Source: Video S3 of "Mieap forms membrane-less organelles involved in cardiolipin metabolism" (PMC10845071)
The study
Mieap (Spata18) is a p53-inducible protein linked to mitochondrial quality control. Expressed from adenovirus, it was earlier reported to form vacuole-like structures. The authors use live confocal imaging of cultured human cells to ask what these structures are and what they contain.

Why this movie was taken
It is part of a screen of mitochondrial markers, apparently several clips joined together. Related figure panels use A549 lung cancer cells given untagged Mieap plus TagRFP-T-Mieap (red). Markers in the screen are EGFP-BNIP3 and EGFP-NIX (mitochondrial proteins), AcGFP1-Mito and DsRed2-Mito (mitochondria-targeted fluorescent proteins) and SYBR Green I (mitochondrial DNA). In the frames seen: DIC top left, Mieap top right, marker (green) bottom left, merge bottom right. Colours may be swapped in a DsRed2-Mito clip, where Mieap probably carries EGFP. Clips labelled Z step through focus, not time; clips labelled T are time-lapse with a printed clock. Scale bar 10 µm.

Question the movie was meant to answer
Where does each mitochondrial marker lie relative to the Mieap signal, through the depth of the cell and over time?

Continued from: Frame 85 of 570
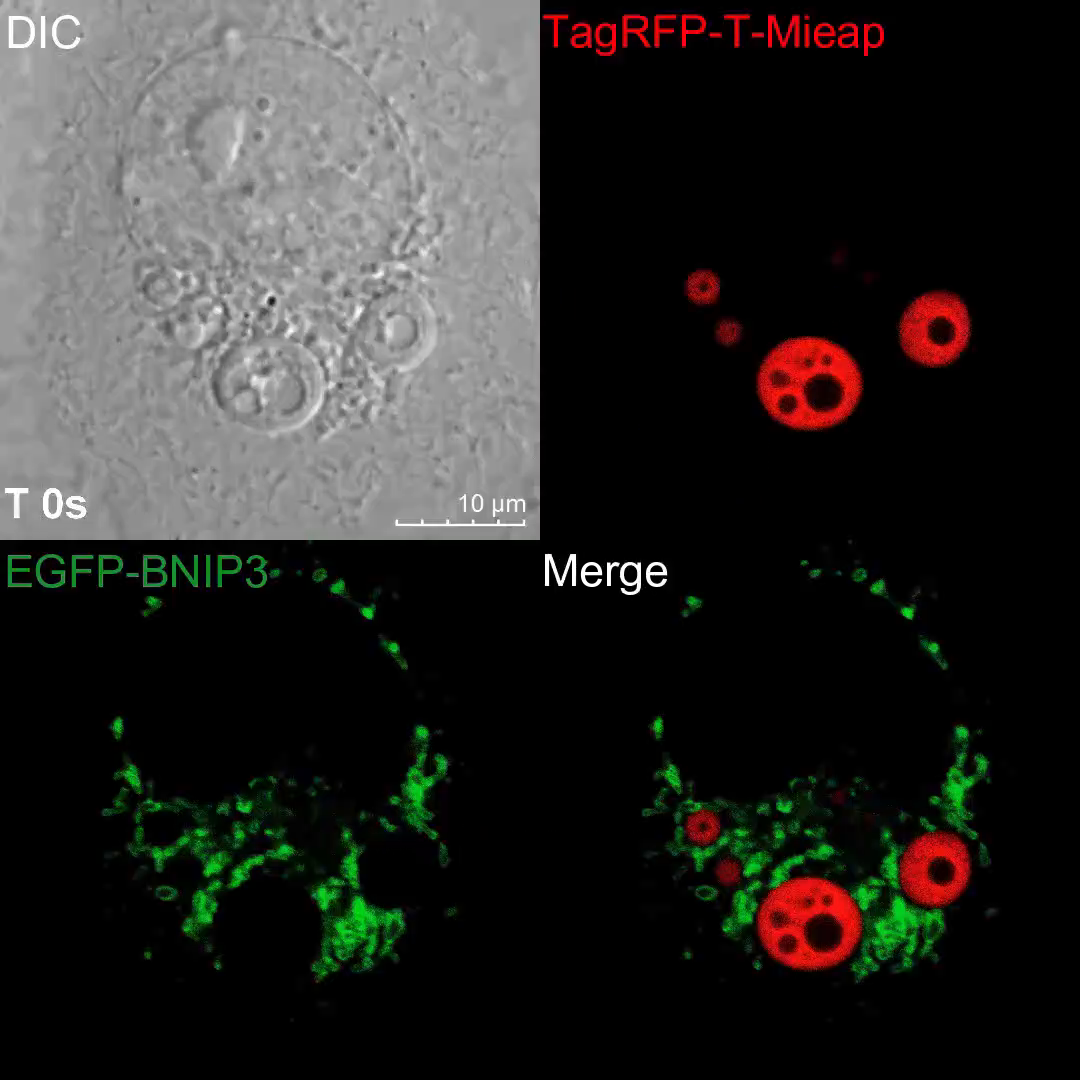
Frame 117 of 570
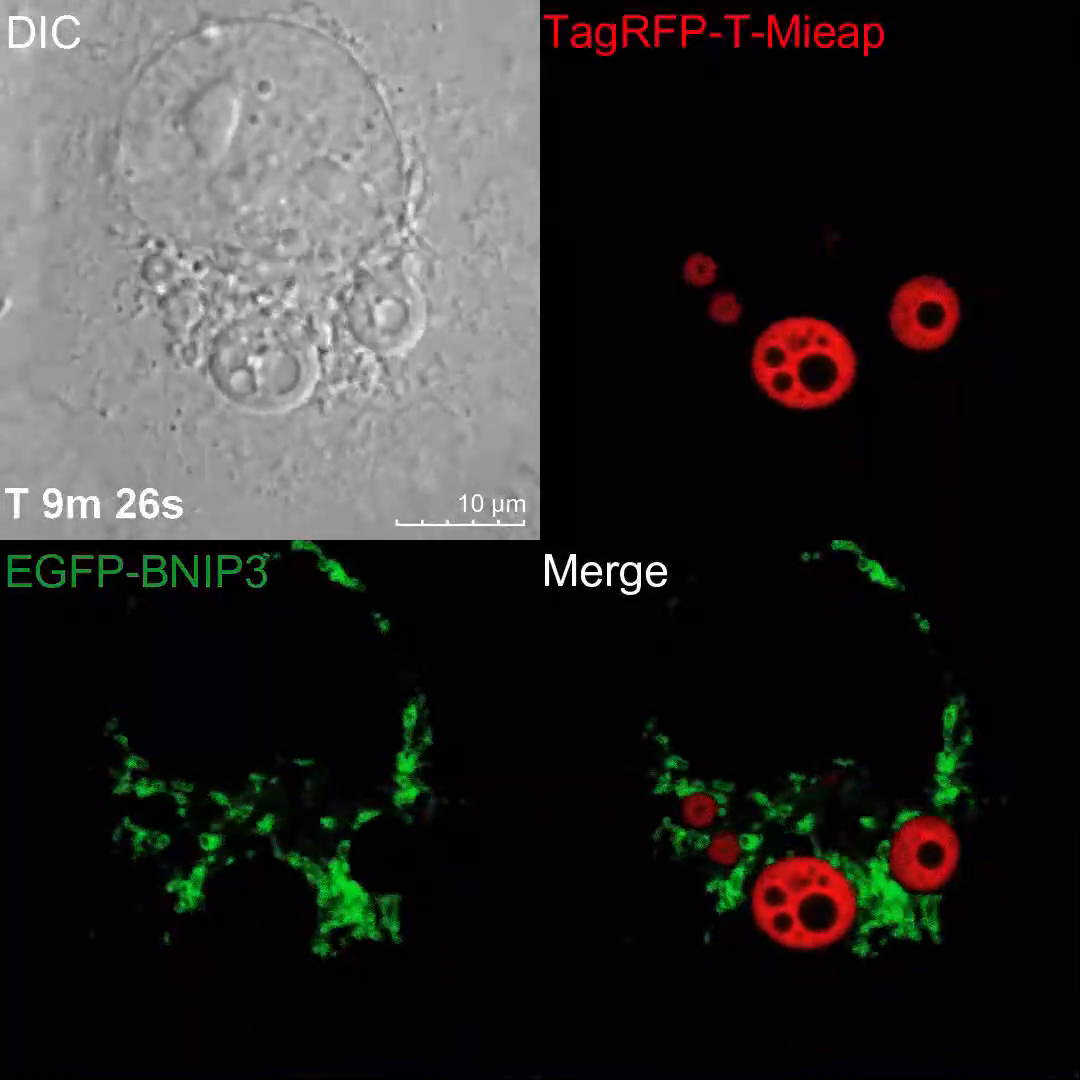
The cell's mitochondria rearrange over 9 min 26 s while the Mieap bodies hold their internal structure. The nucleus and bodies shift together by about 1.5 µm, so this is mostly drift or whole-cell movement. The largest body stays about 8 µm wide and keeps the same arrangement of pockets. Even closely spaced pockets don't merge, which suggests a viscous or gel-like Mieap phase or stabilised pocket surfaces. It doesn't exclude a liquid, because slow coalescence could take longer and exchange of molecules isn't measured.

BNIP3-bearing mitochondria redistribute along the large body's nuclear side. The curved row on the half away from the second-largest body thins unevenly to about a quarter of its starting signal, while signal roughly doubles on the half facing that body, where the cluster persists and spreads along the surface. Others gather along the far nuclear edge. The lost row supports transient crowding; the lasting cluster could be confined or tethered. Clumping or fusion may contribute to its denser look, but individual mitochondria can't be followed. BNIP3 remains undetectable inside the Mieap bodies in this plane throughout the interval.

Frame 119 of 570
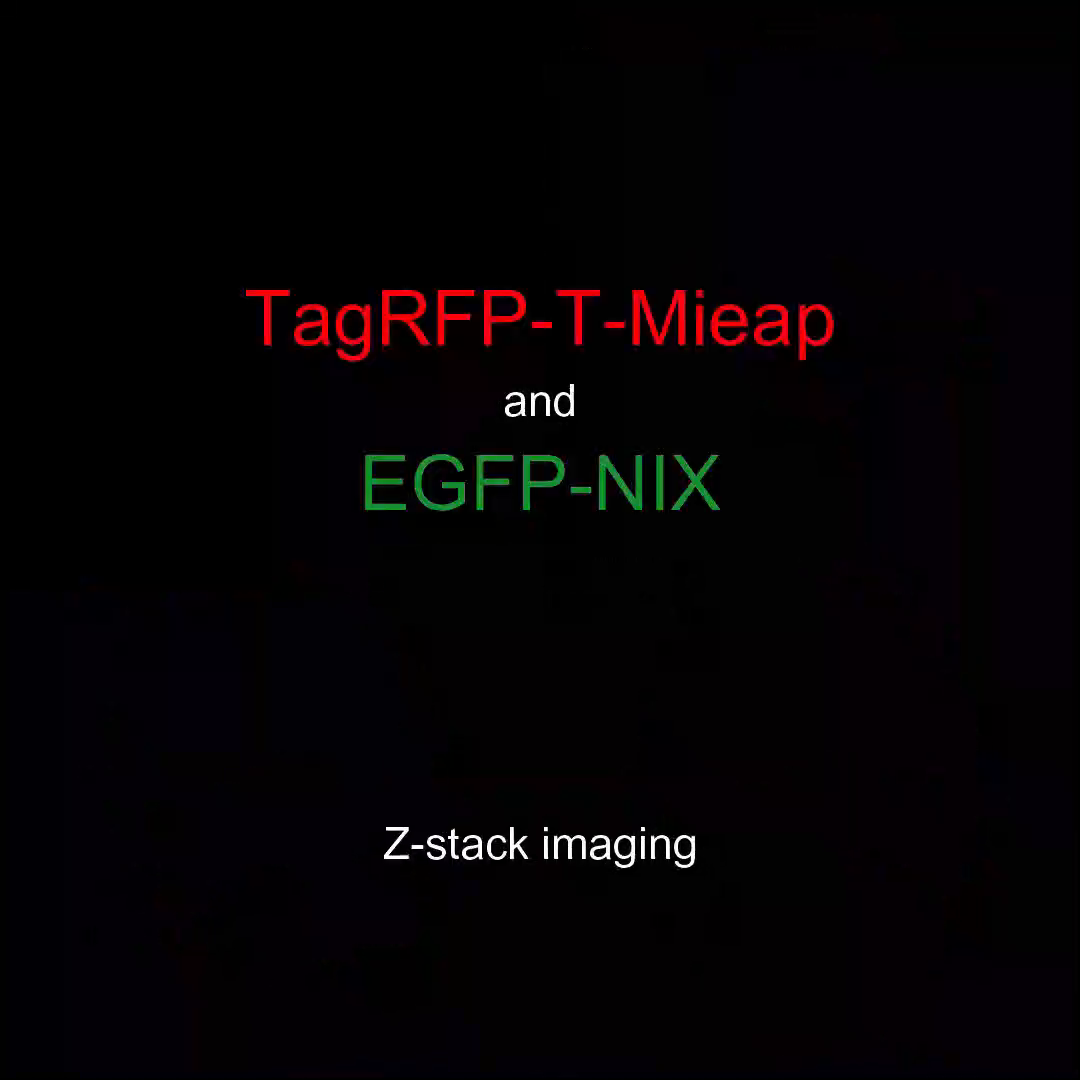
The cell shows no new event: the BNIP3 time-lapse ends at 9 min 26 s, and a title card introduces a focus series of Mieap with EGFP-NIX. Brief entry of mitochondria into a body above or below the filmed plane could have been missed.

NIX (BNIP3L) is a close relative of BNIP3. It also sits mainly in the mitochondrial outer membrane and can recruit LC3-family proteins, and earlier work found that both bind Mieap there (PMC3266916), so Mieap could in principle draw either one in. If Mieap bodies exclude intact mitochondria generally, NIX should likewise outline mitochondria outside them. NIX inside the Mieap phase or its pockets would instead suggest selective recruitment, or a difference between cells. Agreement between the two would strengthen the case for outer-membrane exclusion, but wouldn't show where matrix proteins or mitochondrial DNA lie; the later markers test that.

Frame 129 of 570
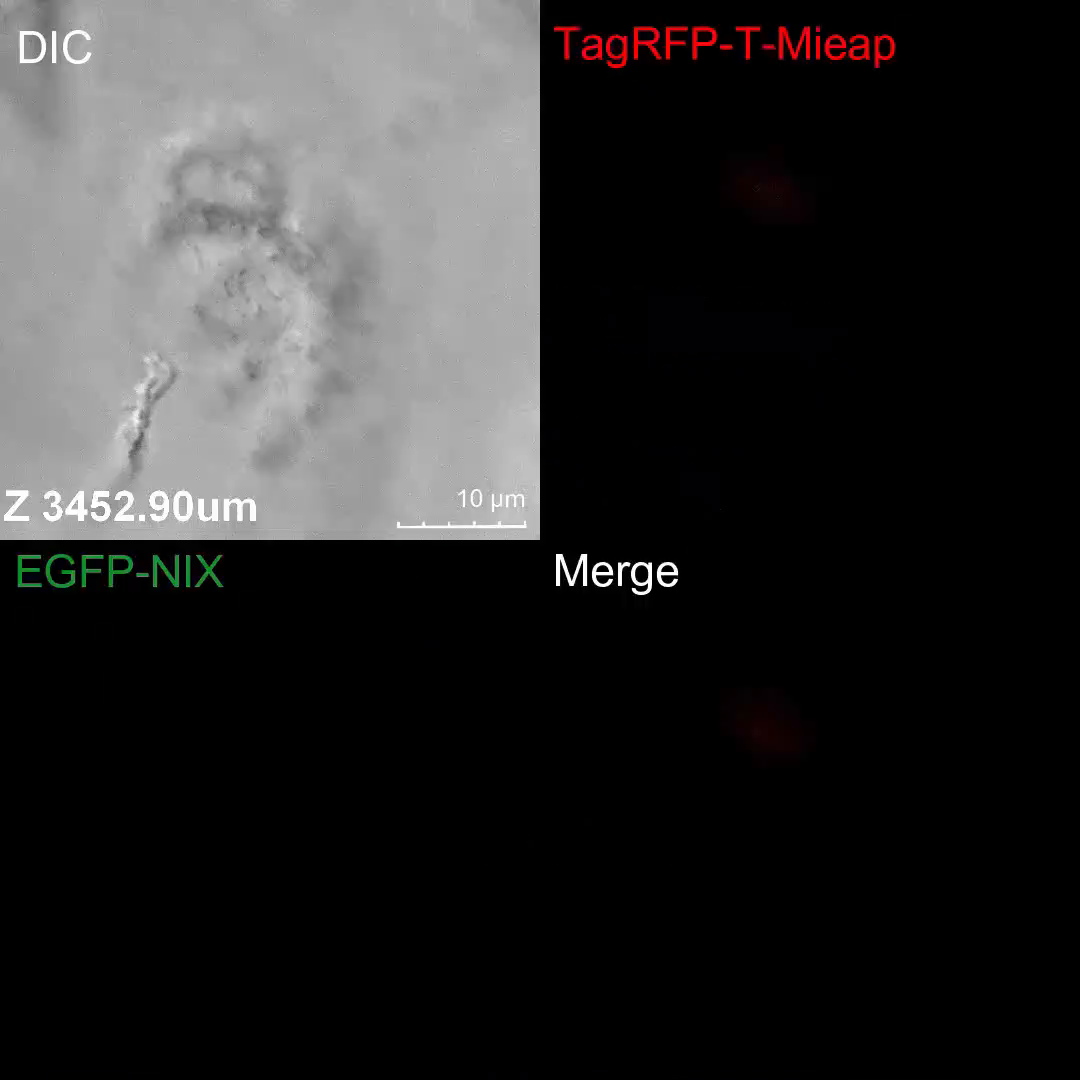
A different cell, making Mieap with EGFP-NIX, begins its focus series at a plane that barely reaches the Mieap body. Mieap appears only as a faint, blurred patch about 6 µm across, lying within a rounded structure roughly 9 µm wide in DIC. That pairing resembles the cap of a large body in the BNIP3-expressing cell, so this cell has probably formed a similar compartment, though its interior and any pockets can't be read yet. A second, granular rounded region nearby shows no detectable Mieap; it could be the nuclear area or ordinary cytoplasm.

NIX is undetectable everywhere, including around the body. This can't count as exclusion, because NIX-bearing mitochondria probably lie in deeper planes, as BNIP3-bearing ones did. Exclusion will mean something only where mitochondria outlined by NIX and the Mieap body are both in focus.

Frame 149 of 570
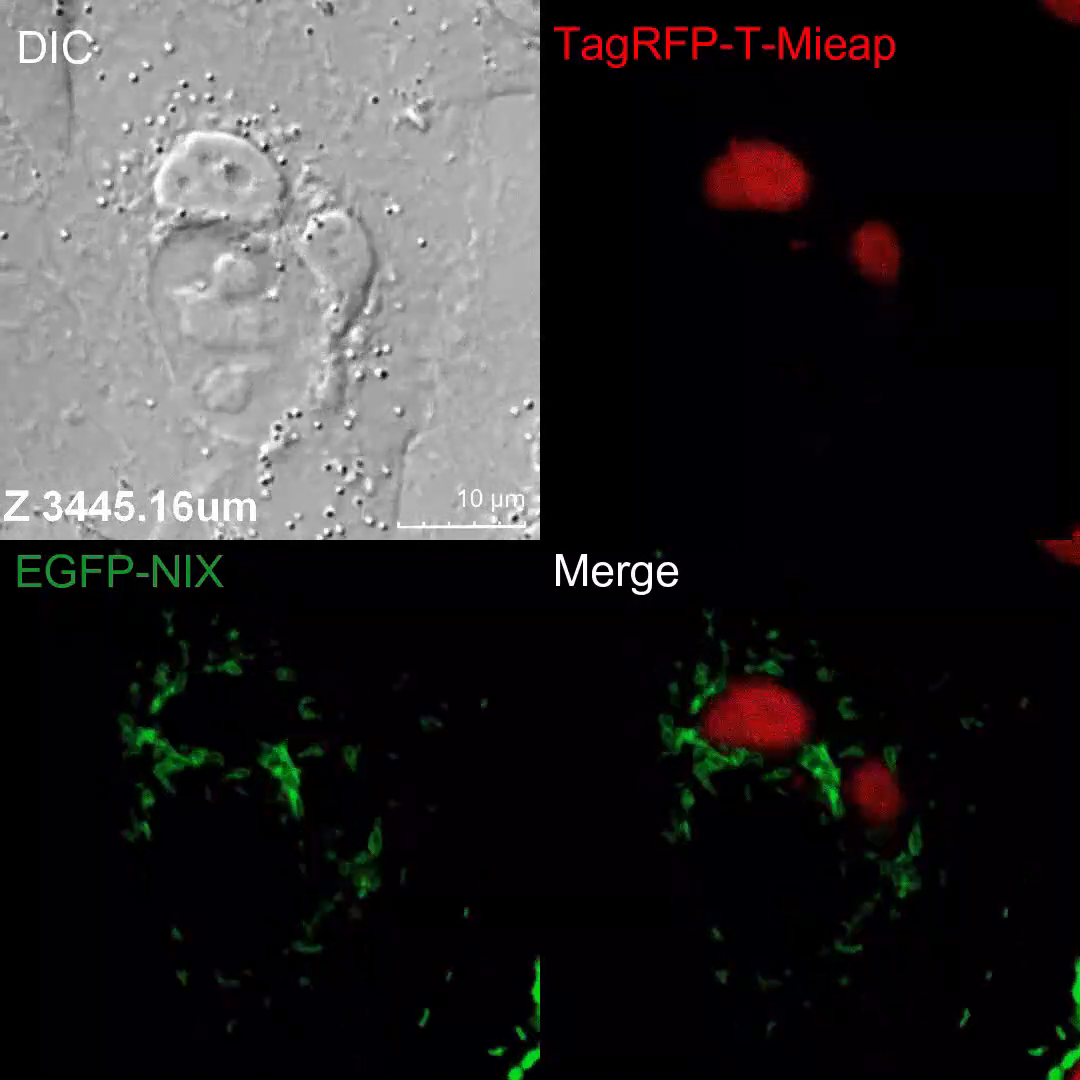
NIX-bearing mitochondria stay outside the Mieap bodies, matching BNIP3 in a different cell and strengthening the case that the bodies exclude outer-membrane-bearing mitochondria. Over 7.7 µm of depth, Mieap fills a body up to nearly 10 µm wide and a smaller neighbour. In the middle planes the neighbour carries a dimmer, tapering extension of Mieap, so it isn't a simple round droplet; it may be drawn out between nucleus and mitochondria, or a second small body may be joined to it. Pockets up to roughly 1.5 µm wide open in the large body's middle planes and largely close by this one, so they are probably enclosed droplets; NIX is undetectable there too.

The granular region I left uncertain is the nucleus: it contains nucleolus-like structures and lacks NIX. The large body is flattened toward it, so it isn't a free sphere; a soft condensate pressed by the nucleus could take this shape, but so could a membrane-bound compartment.

NIX outlines many mitochondria as hollow loops, densest between the two bodies, as BNIP3 did. Around the large body they form a loose, gapped ring rather than a continuous coat, which fits crowding into the remaining cytoplasm, though local tethering remains possible.

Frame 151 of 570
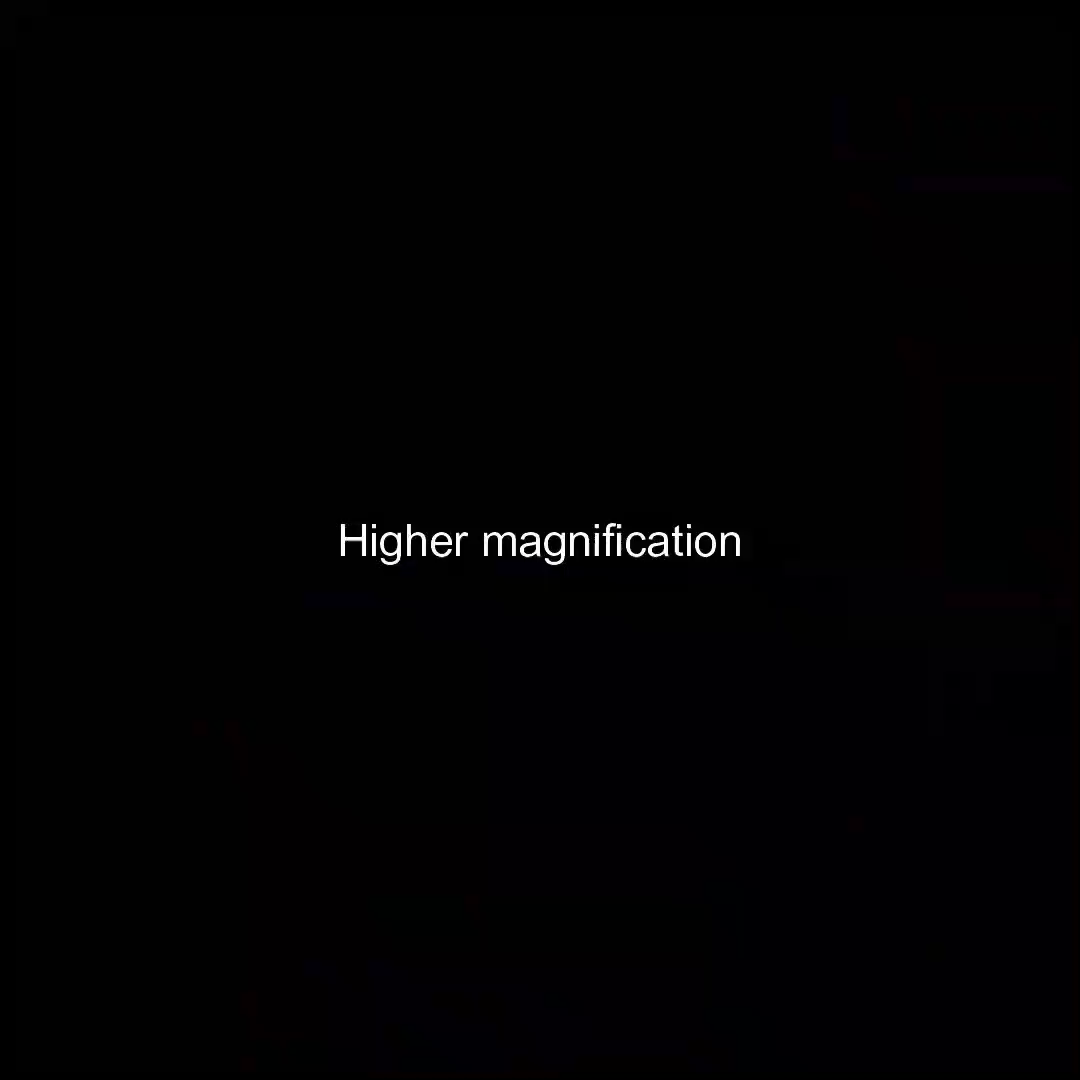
The cell shows no new event: its first NIX focus series ends one section (0.86 µm) further on, and a title card introduces a closer view. In that last section Mieap and NIX both fade sharply, including in a neighbouring cell, so the focus is probably leaving the layer that holds the bodies and mitochondria. Unlike the BNIP3 series, this one appears to pass almost completely through the large Mieap body.

The fading patch of Mieap is still about 7 µm wide rather than shrinking to a point. The body may therefore end in a broad, flattened face, perhaps pressed against the thin cytoplasm near the cell surface, although out-of-focus light could give the same look. NIX forms no visible cap over that end, but its signal is too weak there to exclude a thin layer.

The closer view can test whether NIX-bearing mitochondria touch the body's surface or leave a narrow gap, and whether the small pockets hold any faint NIX.

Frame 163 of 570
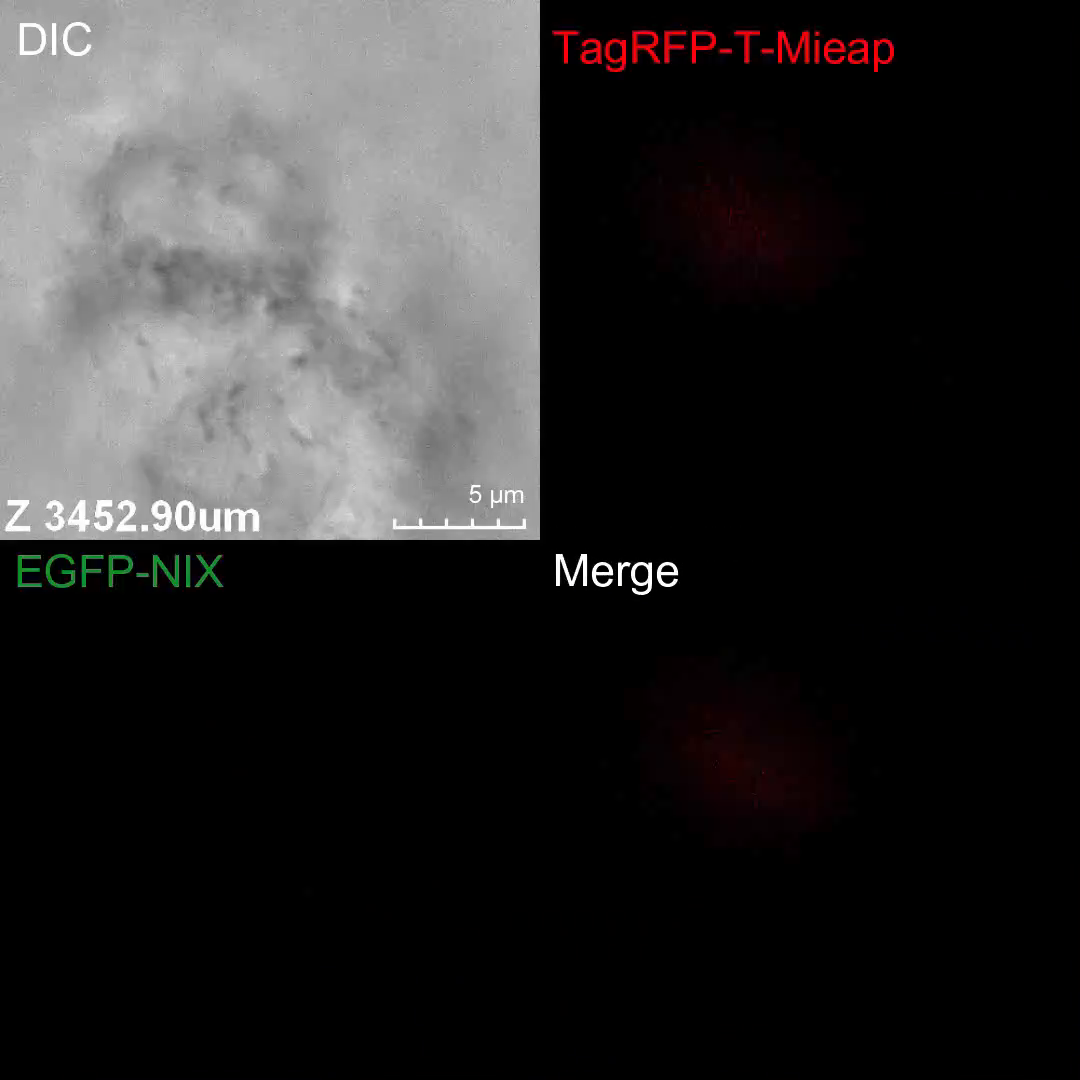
The cell expressing NIX is now seen closer, and the view starts again at the plane that barely reaches the Mieap body, so nothing biological has changed. This is an enlargement of the same focus series, beginning at the same depth, not a second pass from the other side. Mieap is a faint, edgeless haze over the rounded DIC structure, beside the nucleus; no pockets can be read.

The haze is about 5 µm wide at half its brightness, with a dim skirt reaching about 8 µm, whereas the last plane of the series measured about 7 µm. The two ends of the body therefore seem to differ, which agrees with my suggestion of a broader far face, although out-of-focus light from the wide middle contributes to both.

In DIC, a dark granular band runs between the rounded structure and the nucleus. It is probably cytoplasm squeezed between them, and partly overlaps the Mieap haze, perhaps because DIC and blur combine different depths. NIX is undetectable even there, so its absence over the body says nothing about exclusion. Deeper sections should show whether NIX-bearing mitochondria occupy this band and touch the body.

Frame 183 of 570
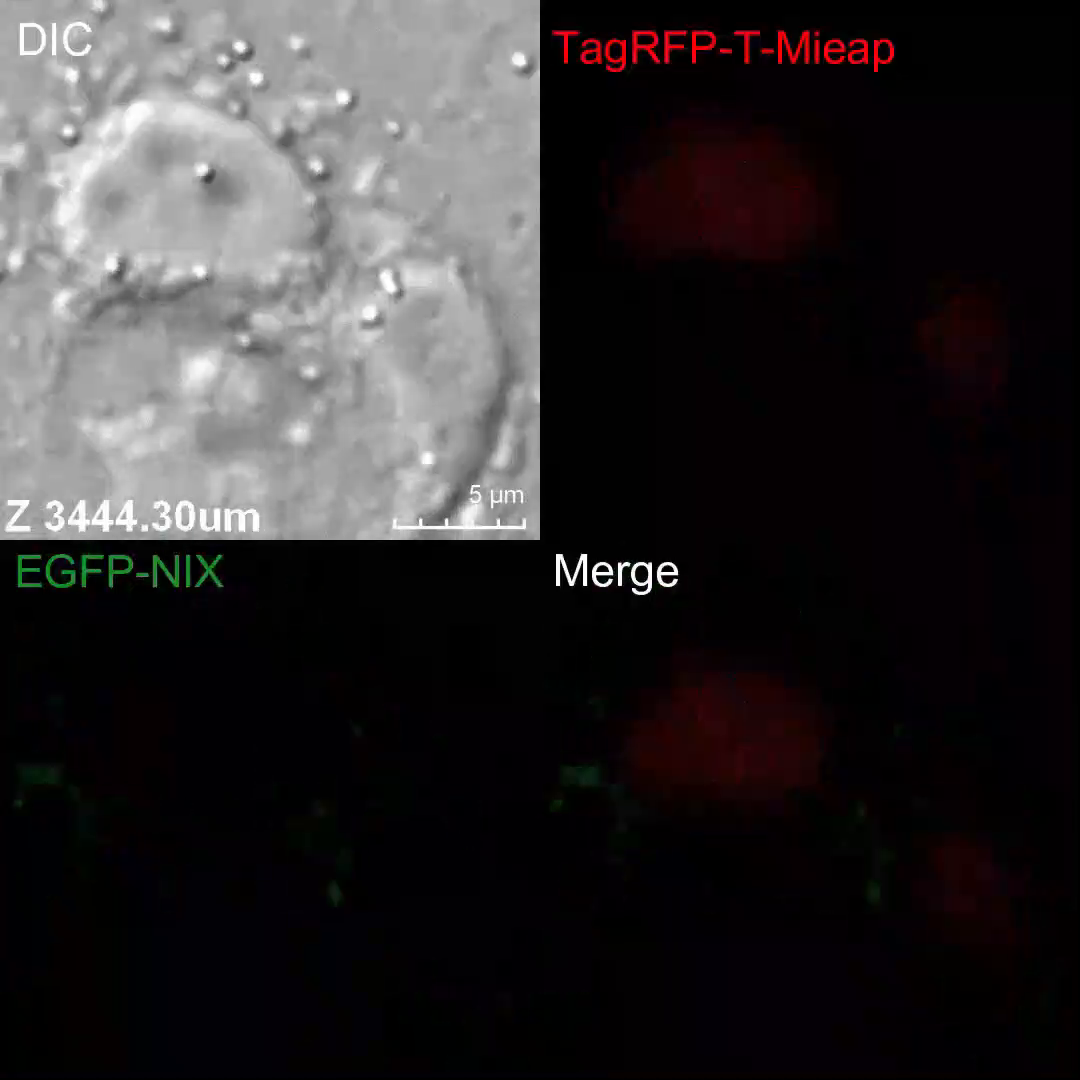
NIX-bearing mitochondria occupy the narrow cytoplasm between the large Mieap body and the nucleus, but not the body itself. Over 8.6 µm of depth they appear there first as sparse fragments, then as a thin row along part of the body's flat face. Elsewhere they pack the gap between the two bodies and form a looser ring on the outer side. Some abut the surface while others leave a narrow gap, which fits confinement better than general attachment. A further Mieap body of about 1 µm comes into view in the deeper planes, beside the packed mitochondria near the nucleus.

Mieap fills a dome nearly 10 µm wide. Its largest pocket opens to about 1.5 µm in the middle planes and nearly closes within roughly 2 µm of depth, so it is probably an enclosed droplet. NIX is undetectable inside.

In this last section Mieap is faint but still about 7 µm wide and flat toward the nucleus, whereas the opposite end was narrower and blurred. This again fits a broad far face, though blur remains possible. The faint NIX here cannot rule out a thin layer beneath it.

